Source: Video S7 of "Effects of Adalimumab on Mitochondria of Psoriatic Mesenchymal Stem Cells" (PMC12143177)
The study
The authors culture human mesenchymal stem cells (MSCs) from skin biopsies of psoriasis patients and healthy controls, expose them to hydrogen peroxide or LPS, and test what the anti-TNF-alpha antibody adalimumab does to the mitochondria of the patient cells.

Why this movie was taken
It is part of a live-imaging set comparing control, psoriatic and adalimumab-treated psoriatic cells under each stress. The listed caption says psoriatic MSCs without adalimumab, treated with LPS for 2 h. The file number (s003) could instead suggest Video S3, control MSCs with LPS; the frames cannot settle which. This is the label-free holotomographic view: grey level reports refractive index, not a fluorescent marker. A separate movie shows the mitochondrial mito-cherry signal. Single panel, maximum-intensity z-projection, 60X, one frame every 2 min, printed clock 0 to 134 min. Scale bar 10 µm. The exact moment of LPS addition is not stated.

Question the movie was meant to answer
Does the appearance or internal structure of the cells change during LPS treatment, and if so when and how?

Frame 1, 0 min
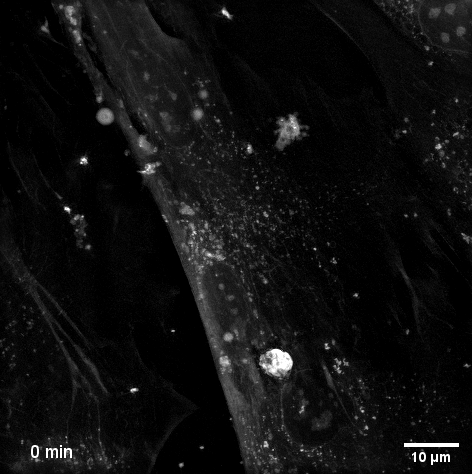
These are skin mesenchymal stem cells, flat, adherent, fibroblast-like cells that pull on their substrate through actin bundles and keep their organelles clustered around the nucleus. Contrast here follows refractive index, so it reports how densely protein and lipid are packed: nucleoli stand out inside paler nuclei, and lipid droplets and lysosomes are the likeliest identities of the brightest granules. Mitochondria probably contribute the fainter short rods and threads, though this view alone cannot prove it.

LPS is known to act on human mesenchymal stromal cells through TLR4, and it also promotes their migration (PMC6945778), so a response could look like altered motility as well as blebbing, vacuoles or rearranged organelles.

At clock 0 the cells look viable and well spread. They overlap as thin sheets with intact, oval nuclei containing several compact nucleoli, and one long cell edge is smooth and taut, suggesting cortical tension. Granules crowd at one pole of the central nucleus and thin out toward the periphery, a normal perinuclear arrangement. The far cell already differs: round, low-index voids about 1-2 µm across form a honeycomb beside its nucleus, so vacuole-like compartments predate everything that follows here. A very dense body about 6 µm across and a knobbly cluster are probably remnants of dead cells or debris. Because the time of LPS addition is unknown, this may not be an unstimulated baseline.

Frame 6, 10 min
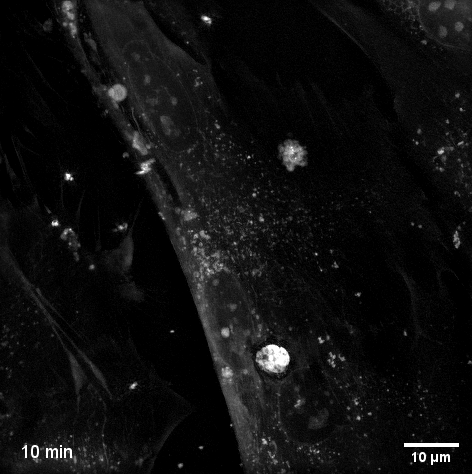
The thin margins of two cells are withdrawing while their interiors stay intact. A narrow cleft between the slender strand and the cell holding the upper nucleus lengthens toward the granule-rich zone from about 4 min, as though overlapping sheets, or parts of one sheet, were being pulled apart. The neighbour across the open gap retracts later: by 10 min its thin lamella has drawn back into a denser fold with fine strands trailing from it, probably retraction fibres still held by adhesions. Actomyosin pulling against weakening adhesions would fit the timescale, but such cells also do this while migrating, so LPS need not be the cause.

The central cell has also begun to shift its nucleus. A nucleolus moves about 1.7 µm away from the granule pole, the granules follow the retreating nuclear edge, and specks in the gap stay put. Nuclei and nucleoli keep their form, the central cells neither bleb nor vacuolate, and the far cell keeps its round voids. The knobbly cluster rounds up and shifts about 4 µm, and a spherical body travels about 5 µm along the strand; both may be riding on the cell surface, so my "debris" label for the cluster is less certain.

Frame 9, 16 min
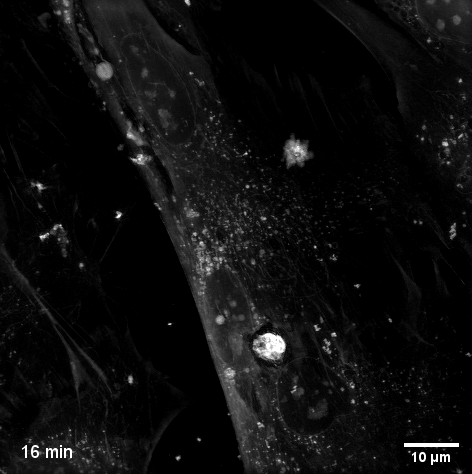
The neighbouring cell across the gap is finishing its retraction. Its dense fold narrows to a thin web by 12 min and is only a thread by 14 min. The thread's bright tip stays put relative to the surrounding cells, which supports my earlier reading of a retraction fibre held by a residual adhesion. Between 14 and 16 min, a small dense body farther back on this margin jumps almost 5 µm away from the gap, probably because an attachment let go and stored tension recoiled. The whole field also shifts by about 1.2 µm in that step, but this is too small to explain the jump. Contractility and adhesion turnover would, whether LPS-driven or ordinary migration.

The central cells hold their shape: their long edge stays taut, the cleft widens little, and granule crowding persists, while the central nucleus withdraws about 1 µm farther from its granules. Nuclear outlines and fine threads look clearer at 16 min across several cells just as the background darkens, so acquisition is a likelier cause than new structure. The spherical body creeps about 3 µm farther along the strand. The knobbly cluster keeps reshaping its lobes, so it may be a blebbing fragment or loose aggregate.

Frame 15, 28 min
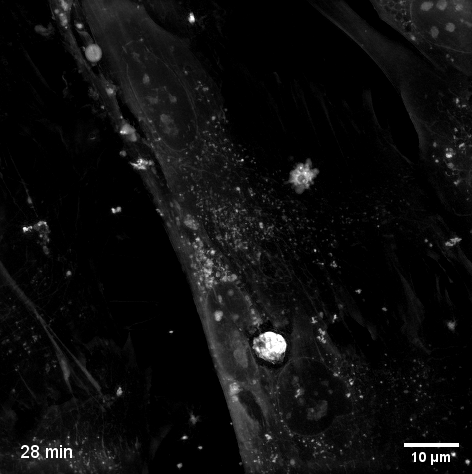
The retraction deepens in the neighbour across the gap and reaches the far cell's border, and the thin margins, not the cell bodies, give way. I said the neighbour was finishing, but its pointed lower lamella also pulls back between 18 and 28 min, leaving straight, fixed fibres across the bared substrate. Its thread is still attached at 20 min and fades by about 24-26 min, while the bright tip remains, perhaps as a membrane remnant at an old attachment.

Beside the far cell, a thin film drops to background between 20 and 22 min, opening a clearing with a concave edge held at fixed points, as cortical tension around remaining adhesions would produce. Sharp-edged windows on the far side of the granule-rich zone, one with a thin strand bridging its outer side, were already near background; they stand out partly because the background darkened at 16 min.

The first cleft narrows at its lower end but opens beside the upper nucleus, so the overlapping cells are sliding rather than steadily separating. The central nucleus retreats about 1 µm more, and coarse granules pack against the pole it leaves. Nucleoli persist and no cell body blebs. This remains compatible with LPS-altered contractility or ordinary migration.

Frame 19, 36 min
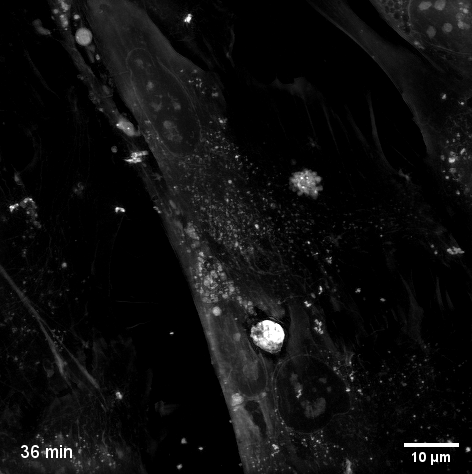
The central cell repositions its nucleus while a neighbouring thin margin ruffles. The nucleus and its nucleoli slide about 3 µm away from the granule pole, whereas one bright round body that appeared to lie inside the nucleus creeps about 1 µm the other way, so it is probably a vesicle, droplet or surface-bound body above or below it. Actomyosin pulling or microtubule motors could move the nucleus; in migrating fibroblasts, actin flow acting on cables over the nucleus does so (PMC8043254). The granules fill the vacated pole, and from about 32 min several look larger and ring-like. Swollen or clustered lysosomes would fit, but a change in focus could also reveal the rims, as nuclear outlines sharpen elsewhere.

Beyond the upper nucleus, a denser fold rises at 32 min along the scalloped edge of a clearing that was already there. The edge itself stays close to its earlier position through 36 min, so a ruffle folding back on an anchored margin fits better than retraction. Straight fibres toward the far cell's window become more distinct, consistent with tension between remaining adhesions. Nuclei and nucleoli stay intact and no cell body blebs, so remodelling remains local and not specific to LPS.

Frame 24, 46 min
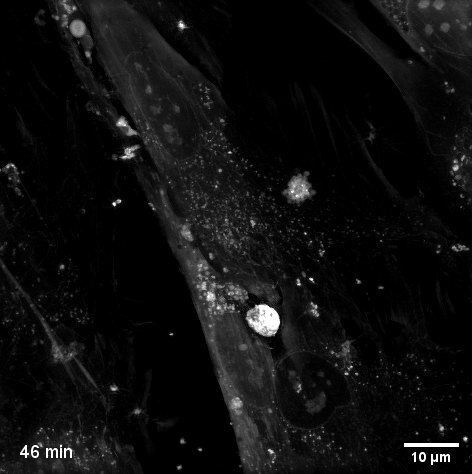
The central cell keeps moving its nucleus away from the granule pole, and the coarse granules spread against the pole it vacates. The nucleus and its small nucleolus shift about 2 µm more, while the round body near its edge travels about 3 µm the opposite way and enters the granule cluster at 40-42 min. It remains the brightest body there at 46 min, so it has not fused or dispersed; opposite movement of body and nucleus supports its lying outside the nucleus, either in the cytoplasm or on the cell surface. The granules stay discrete and do not keep enlarging, which weakens my suggestion of swollen lysosomes.

The margins remodel in both directions. The oval gap near the central nucleus shrinks from 38 min and is closed by 46 min, while the cleft between the slender strand and the granule-rich sheet reopens with sharp, curved edges at 44-46 min. Spreading or sliding in one place and tension in another suggests local adhesion turnover rather than whole-cell contraction. The fold beyond the upper nucleus thins from 40 min and is gone by 44 min, leaving the margin where it was, as expected of a ruffle. Nucleoli persist and no cell body blebs, so nothing here is specific to LPS.

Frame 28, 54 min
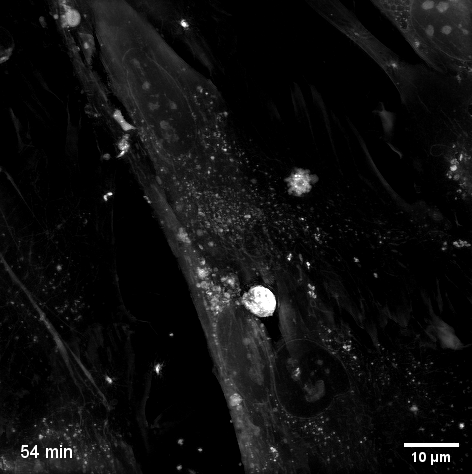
The central cells now slide along one another while their overlapping sheets reseal. The cleft between the slender strand and the granule-rich sheet shrinks and is nearly closed by 54 min, again a reversible opening. Over the same 8 min the dense body advances steadily by about 3.5 µm toward the coarse granules, and the rounder lower nucleus follows by about 2 µm, while debris in the gap stays put. So this is not stage drift; probably actomyosin flow or whole-cell movement carries them. The central nucleus stops withdrawing and creeps about 1 µm back toward its granules, so its earlier displacement was not a sustained polarization.

Farther out, dense folds rise from thin margins at 52-54 min, either ruffling or retracting. A round, vesicle-like body about 6 µm across passes over the neighbour across the gap at 5-8 µm/min, probably detached and drifting. I see no blebbing of the central cells, and nucleoli persist, so an LPS-specific change remains unproven.

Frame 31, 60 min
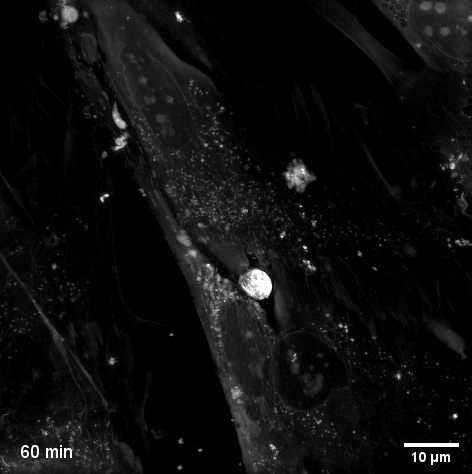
The central cell now separates from the granule-rich sheet beside it, reversing the resealing I described at 54 min. A dark curved border appears around its granule pole at 56 min, and by 60 min a continuous cleft runs from the slender strand to the dense body. The opposing sheet draws up into a smooth, denser lip at 58-60 min, probably as cortical actomyosin pulls on an edge whose contacts have let go.

The cleft also shows the strand continuing into the central cell, so the strand is probably that cell's tapered process. Its coarse granules are squeezed from a broad clump into a wedge within this taper, which looks like crowding by the changing cell shape rather than new granules.

The dense body advances about 3 µm more, while the central, upper and lower nuclei move roughly 1-1.5 µm the same way, so the joined cells are still sliding. One outlying fold seen at 54 min is gone by 56 min, favouring a transient ruffle. Nucleoli persist and no cell body blebs, so an LPS-specific effect remains unproven.

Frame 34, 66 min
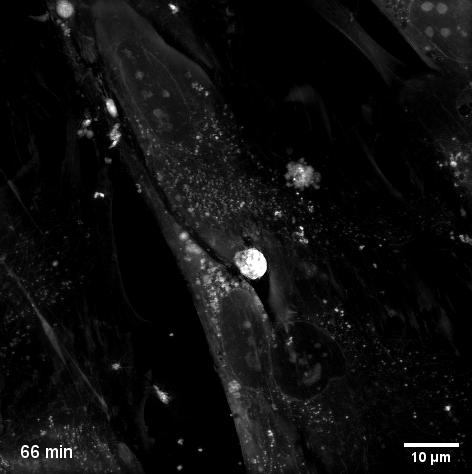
The central cell is now separating from the neighbouring sheet along most of their shared border. The cleft runs from beside the upper nucleus past the dense body, longer but narrower than at 60 min. The sheet's dense lip has softened into a flatter edge, so the contraction I inferred there has probably relaxed.

The central nucleus advances almost 2 µm into its granule wedge, continuing to undo its early withdrawal. The lower nucleus follows by a similar distance and the upper by about 1 µm. The dense body travels about 4 µm at a steady pace, outrunning these nuclei. The round body that began over the central nucleus also outruns them, moving about 3 µm up the taper. Both are therefore probably carried over the cell surface, or through the cleft, rather than simply moving with the cell bodies.

A peripheral fold vanishes and another rises beyond the sheet, again like ruffling. The far cell keeps the pocket of low-index, vacuole-like compartments it has had since clock 0, and a larger void about 2 µm across, in view at the field border since about 60 min, sits near it, perhaps in another cell moving in. Neither is a new or LPS-specific change.

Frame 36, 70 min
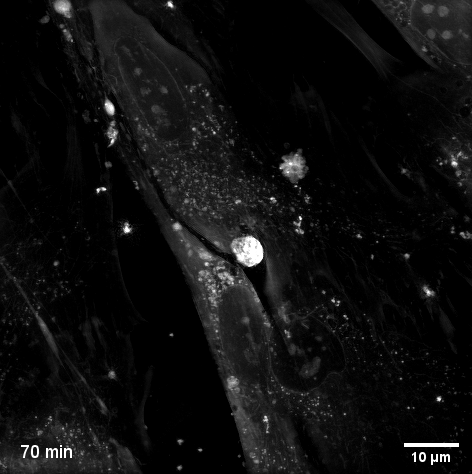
The joined cells keep sliding together, while the central cell's separation now extends over the lower nucleus. The cleft below the dense body sharpens into a narrow border that crosses part of that nucleus by 70 min and obscures its upper outline, so the separating margins probably overlap it. Fine filaments and a ragged, denser fringe there look like stretched or ruffling membrane. The lower nucleus moves about 1.5 µm and the central nucleus about 1 µm toward the granule wedge, whose granules are now packed into tighter clusters. The dense body advances steadily by about 2.3 µm, still faster than the nuclei.

Several small fragments cross the open gap at roughly 5-10 µm/min while other specks there stay put; this is far too fast for cell crawling, so they are probably free debris carried by the medium. Two round voids 1-2 µm across become distinct near the far cell at 68 min and remain at 70 min, in front of the larger void at the field border. In a projection, a void shows only where no denser layer covers it, so they may have been uncovered rather than newly formed. Nucleoli persist and no cell body blebs.

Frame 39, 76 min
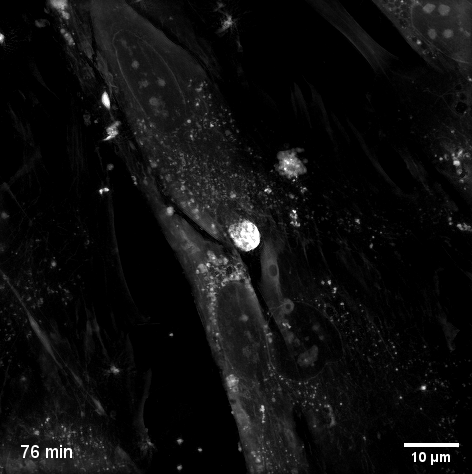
The cell bearing the lower nucleus gathers its ruffled margin into a smooth, denser strap, and vesicle-like compartments appear there. A small low-index oval is visible in the strap from 72 min and reaches roughly 2 µm by 76 min, while the ragged fringe over the nucleus gives way to a ring-like body at 74-76 min. Ruffles closing into macropinosomes would explain this sequence, and LPS does induce ruffles and macropinocytic cups in macrophages (PMC12702681), but a membrane hole or stress vacuole is also possible.

Low-index gaps also become clearer among the central cell's coarse granules. Near the far cell the two small voids seen at 70 min fade, while others stand out beside the larger void at the field border, so their visibility changes within minutes although vacuole-like compartments persist.

The cleft reseals beside the upper nucleus but opens more clearly next to the lower one, so contacts still turn over locally. The dense body and the round body that began over the central nucleus, now on its taper, each move about 3 µm the same way, outpacing the nuclei; surface transport by cortical flow could carry both. Nucleoli persist and no cell body blebs.

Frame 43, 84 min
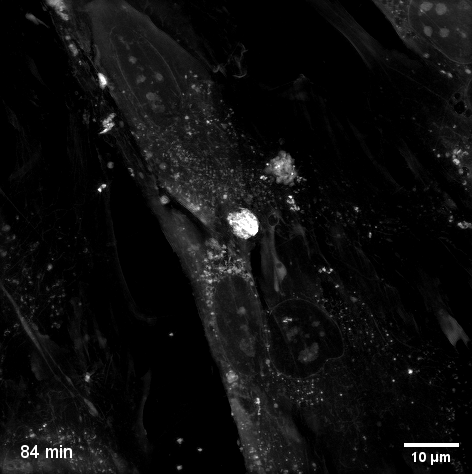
The dense strap is sliding off the lower nucleus and drawing toward the granule-rich sheet. Its ragged lower end shortens into a forked tail by 84 min, while the uncovered nucleus, now with a complete outline, stays almost still. I assigned the strap to the lower nucleus's cell, but it may instead be a trailing margin of the sheet, pulled in by actomyosin as adhesions let go.

The low-index oval travels about 9.5 µm the same way at a fairly steady 1-1.5 µm/min and has a distinct rim beyond the strap's tip by 82-84 min. The ring-like body follows by about 7 µm, but its pale centre fades by about 82 min and leaves a solid lump in the tail. A rimmed compartment that survives such transport is more likely a vesicle, possibly a macropinosome, than a hole; the ring that filled in was more likely a fold. Uptake itself is unproven.

The dense body and the round body on the taper advance about 2 µm, and the central nucleus about 1.4 µm. A far peripheral fold rises and fades, while the far cell's voids persist. Nucleoli persist and no cell body blebs, so nothing is yet LPS-specific.

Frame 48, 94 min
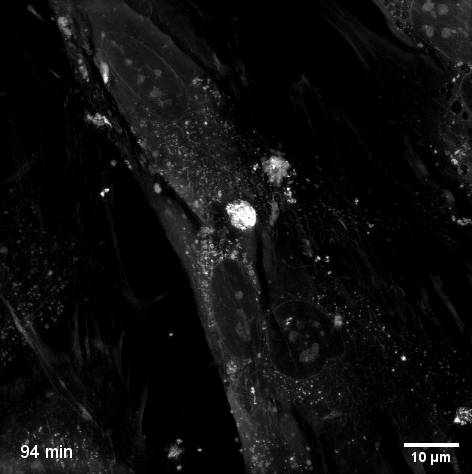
The central cell now advances its nucleus along its taper while the cell beside it stays put, so the two are shearing past each other. The central nucleus moves about 2.5-3 µm and its granule clump a similar distance, but the lower nucleus and its nucleoli barely move, and the cleft between these cells lengthens. The upper nucleus also shows little net movement, but it begins to rotate, its long axis turning about 10° away from the strand after holding within a few degrees until now. Unequal cortical pull on its two sides could turn it. The dense body slows to about 1.5 µm, reversing its earlier lead over the central nucleus, probably because its surface attachment or the local cortical flow changed.

The strap shortens from about 13 to 5 µm as its tail is drawn in, consistent with a retracting margin. Its rimmed compartment persists but slows to about 0.4 µm/min, favouring a vesicle over a hole.

More round voids are visible near the far cell, but the rounded edge of another nucleus arrives beside them, so a vacuolated neighbour is at least partly moving into view. New filament-like folds rise in the neighbour across the gap. Nucleoli persist, no cell body blebs, and an LPS-specific cause remains unproven.

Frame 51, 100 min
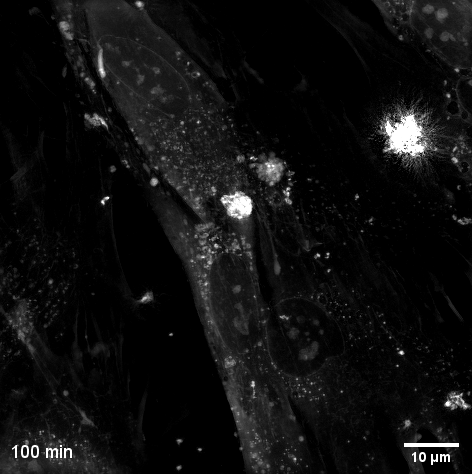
The granule-rich sheet's margin beside the cleft collapses from a film into a fibre. A broad, fan-shaped fold at 96 min narrows by 98-100 min to a thin strand with a bulbous tip that creeps back about 1.5 µm, as expected when membrane and cortical actin draw back from a few remaining adhesions. The earlier strap is lost by 98 min, yet its rimmed compartment remains almost in place, again favouring a vesicle over a hole.

The central nucleus advances about 1 µm while the lower and upper nuclei move about half that, so shear continues but slows. The upper nucleus turns another 10° or so in these 6 min, its fastest rotation yet, suggesting that the sheet above the cleft is being reshaped as it pulls in. The dense body moves about 2 µm, again outpacing the nuclei.

A very dense body, about 8 µm across, appears over the far cell at 100 min but was absent at 98 min. Its sudden arrival suggests a floating dead cell or aggregate rather than local death; its radiating spikes are probably reconstruction artefact. The voids near the far cell are still visible at 98 min and harder to judge beneath the floater. Nucleoli persist and the central cell bodies do not bleb.

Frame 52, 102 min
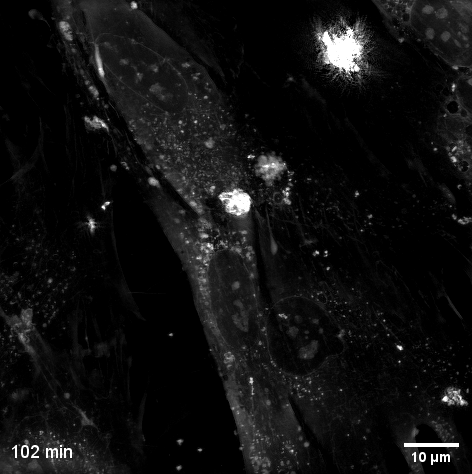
The granule-rich sheet keeps drawing its last strand back from the cleft, while the central cell bodies change little. The bulbous tip recoils about 3.5 µm in 2 min, faster than the earlier 1.5 µm, as though a residual adhesion had weakened and let cortical tension shorten the fibre. The rimmed compartment again stays put. The central nucleus and dense body each advance only about 0.6-0.8 µm, and the lower nucleus barely moves, so the shear remains slow and the dense body no longer leads.

The spiky body travels roughly 19 µm, clear of the far cell. No crawling cell moves this fast, which strengthens my view of a floating dead cell or aggregate. A small bright body in the open gap also disappears, and a similar one appears about 17 µm away in nearly the same direction, so medium flow probably carried both.

With the floater gone, the far cell still shows a round void about 2 µm across, supporting persistent vacuole-like compartments but not their increase. Nucleoli persist and no cell body blebs.

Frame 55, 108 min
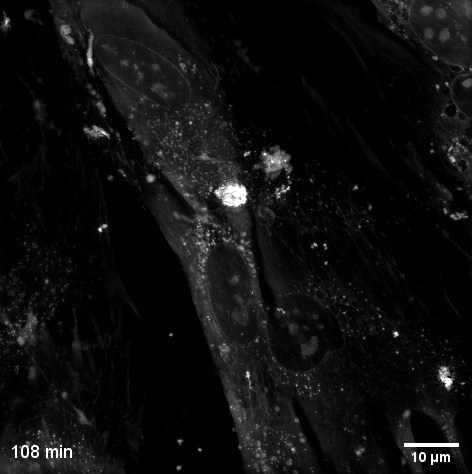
The granule-rich sheet finishes taking back its last strand. The bulbous tip withdraws about 2-3 µm per 2 min until only a stub remains at 106 min, and curled, loop-like folds replace it by 108 min. Slack membrane gathering after the adhesions let go would explain this. I can no longer follow the rimmed compartment there, so it may have fused, collapsed or become hidden.

The shear has almost stopped: the central and lower nuclei both move about 1 µm the same way, while the upper nucleus barely moves. Its rotation slows too, leaving its long axis about 25-30° from where it lay at 84 min, so the upper cell's nucleus has been reoriented while the sheet withdrew. The dense body covers about 1.5 µm. The knobbly cluster moves similarly and grows more separate lobes, resembling a blebbing fragment.

Toward the periphery, a cell sheet holds a wider, sharp-edged window. Near the far cell, the rimmed, low-index body with one dense spot is now large, smooth-edged and nucleolus-bearing, so it is a second nucleus rather than a vacuole. Round voids sit along its border; as it is still sliding into view, more voids in the field need not mean more vacuolation. Nucleoli persist and no central cell body blebs.

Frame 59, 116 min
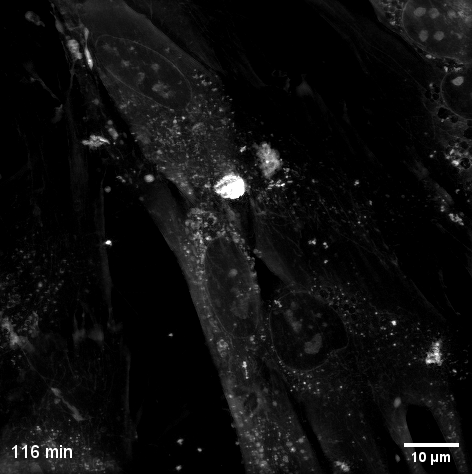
The central cell is pulling its contacts apart again, while vacuole-like compartments become more evident in its cytoplasm. A dark wedge opens between the central and lower nuclei from 112 min. By 116 min the thin film beneath the dense body has drawn into narrow strips, and the curled folds nearby are gone, fitting tension gathering slack membrane as adhesions let go. The central nucleus advances about 1.2 µm and the dense body about 1.5 µm, while the lower nucleus shifts slightly away.

Rings with pale centres stand out among the coarse granules, and a low-index oval about 3 µm across emerges beyond the opposite nuclear pole by 110 min and persists. Swollen endolysosomes or macropinosomes are possible, as is local thinning or focus. The neighbour's curved lamella also withdraws.

The second nucleus near the far cell slides about 1.5 µm farther into the field, bringing its row of round voids with it. These voids belong to an already vacuolated cell rather than marking a sudden onset. Nucleoli persist, with no blebbing of central cells, and an LPS-specific cause remains unproven.

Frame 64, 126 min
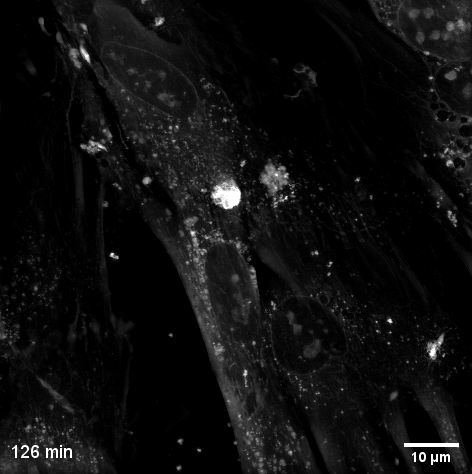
The upper and central parts of the joined cells have reversed their slide. Mostly after 120 min, the upper nucleus moves about 1-2 µm back toward the central cell, the dense body about 1.5 µm and the knobbly cluster about 3 µm, while the central and lower nuclei move about 1 µm or less. The upper nucleus's rotation also stops near 120 min, about 30° from its earlier axis. Several specks in the gap stay put, so this is not stage drift; a shift in the balance of cortical tension is likely.

Beyond the upper cell, a thin membrane ribbon reaches about 10 µm by 120-122 min. Round outlines form and vanish in its folds at 120 and 124 min, and by 126 min it has curled up, as a ruffle losing an anchor would. The upper cell's edge also becomes notched.

The ring-like granules I emphasized at 116 min collapse into a narrow row beside the central nucleus, weakening the case for lasting vacuolation there, although the low-index oval persists. The voids near the far cell are clearer and lie in a row along the second nucleus. Nucleoli persist without central blebbing; LPS specificity remains unproven.

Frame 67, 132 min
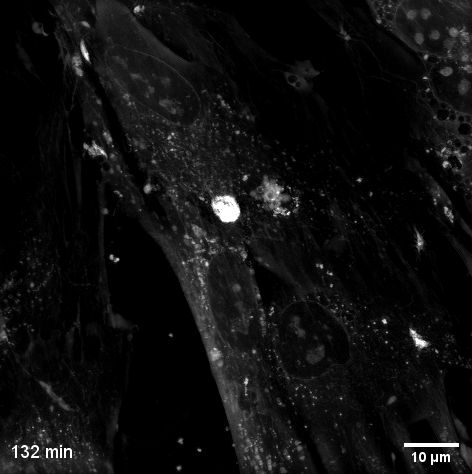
The joined cells now carry their reversed slide together, as the central and lower nuclei join it. Between 126 and 132 min the central nucleus moves about 2 µm, the upper and lower ones a little over 1 µm, and the dense body and knobbly cluster 2.5-3 µm, while specks in the gap scarcely move. Surface bodies again outpace nuclei, consistent with cortical flow on top of cell movement.

The membrane loops beyond the upper cell tangle at 128 min, then compact into a flat patch about 6 µm wide that encloses two rounded low-index compartments by 132 min. This is the clearest sequence yet fitting a ruffle folding into macropinosomes, though fluid trapped between folds or a detached fragment is also possible.

The cleft beside the upper nucleus widens, and a peripheral sheet's windows enlarge. Small ringed compartments sit beside the lower nucleus, but the central cell's low-index oval becomes indistinct, so it may be transient. Nucleoli persist without central blebbing; LPS specificity remains unproven.

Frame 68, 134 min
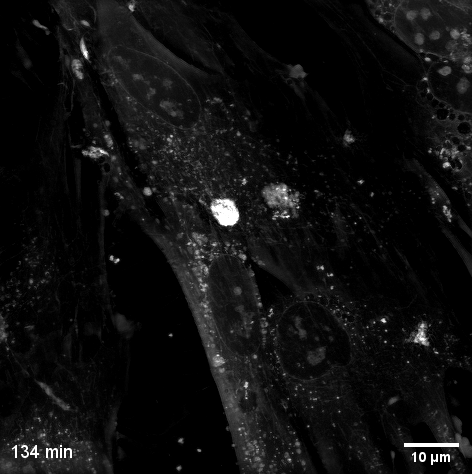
The membrane patch beyond the upper cell collapses, so the sequence I called the clearest for macropinocytosis now looks weaker. Its two low-index compartments disappear as it shrinks to a small dense clump about 3 µm across; fluid trapped between folds, or vesicles that burst or emptied, would explain this better than stable uptake. The knobbly cluster likewise draws in its lobes and becomes a compact, granular ball, which fits a fragment ending a round of blebbing.

The joined cells continue their reversed slide, the nuclei and dense body all moving only about 0.5 µm. The central cell's low-index oval is distinct again beyond its nucleus, so I was too quick to call it transient; sharper nuclear outlines show that focus affects its visibility.

By the end, nucleoli and the central cell bodies remain intact. The movie shows continual, largely reversible remodelling of margins and contacts, together with a lasting reorientation of the upper nucleus. Vacuole-like compartments persist around the far cells, but the far cell had them at clock 0, so they are not an end-stage change. Without a dated LPS addition or an untreated match, none of this can be attributed to LPS.

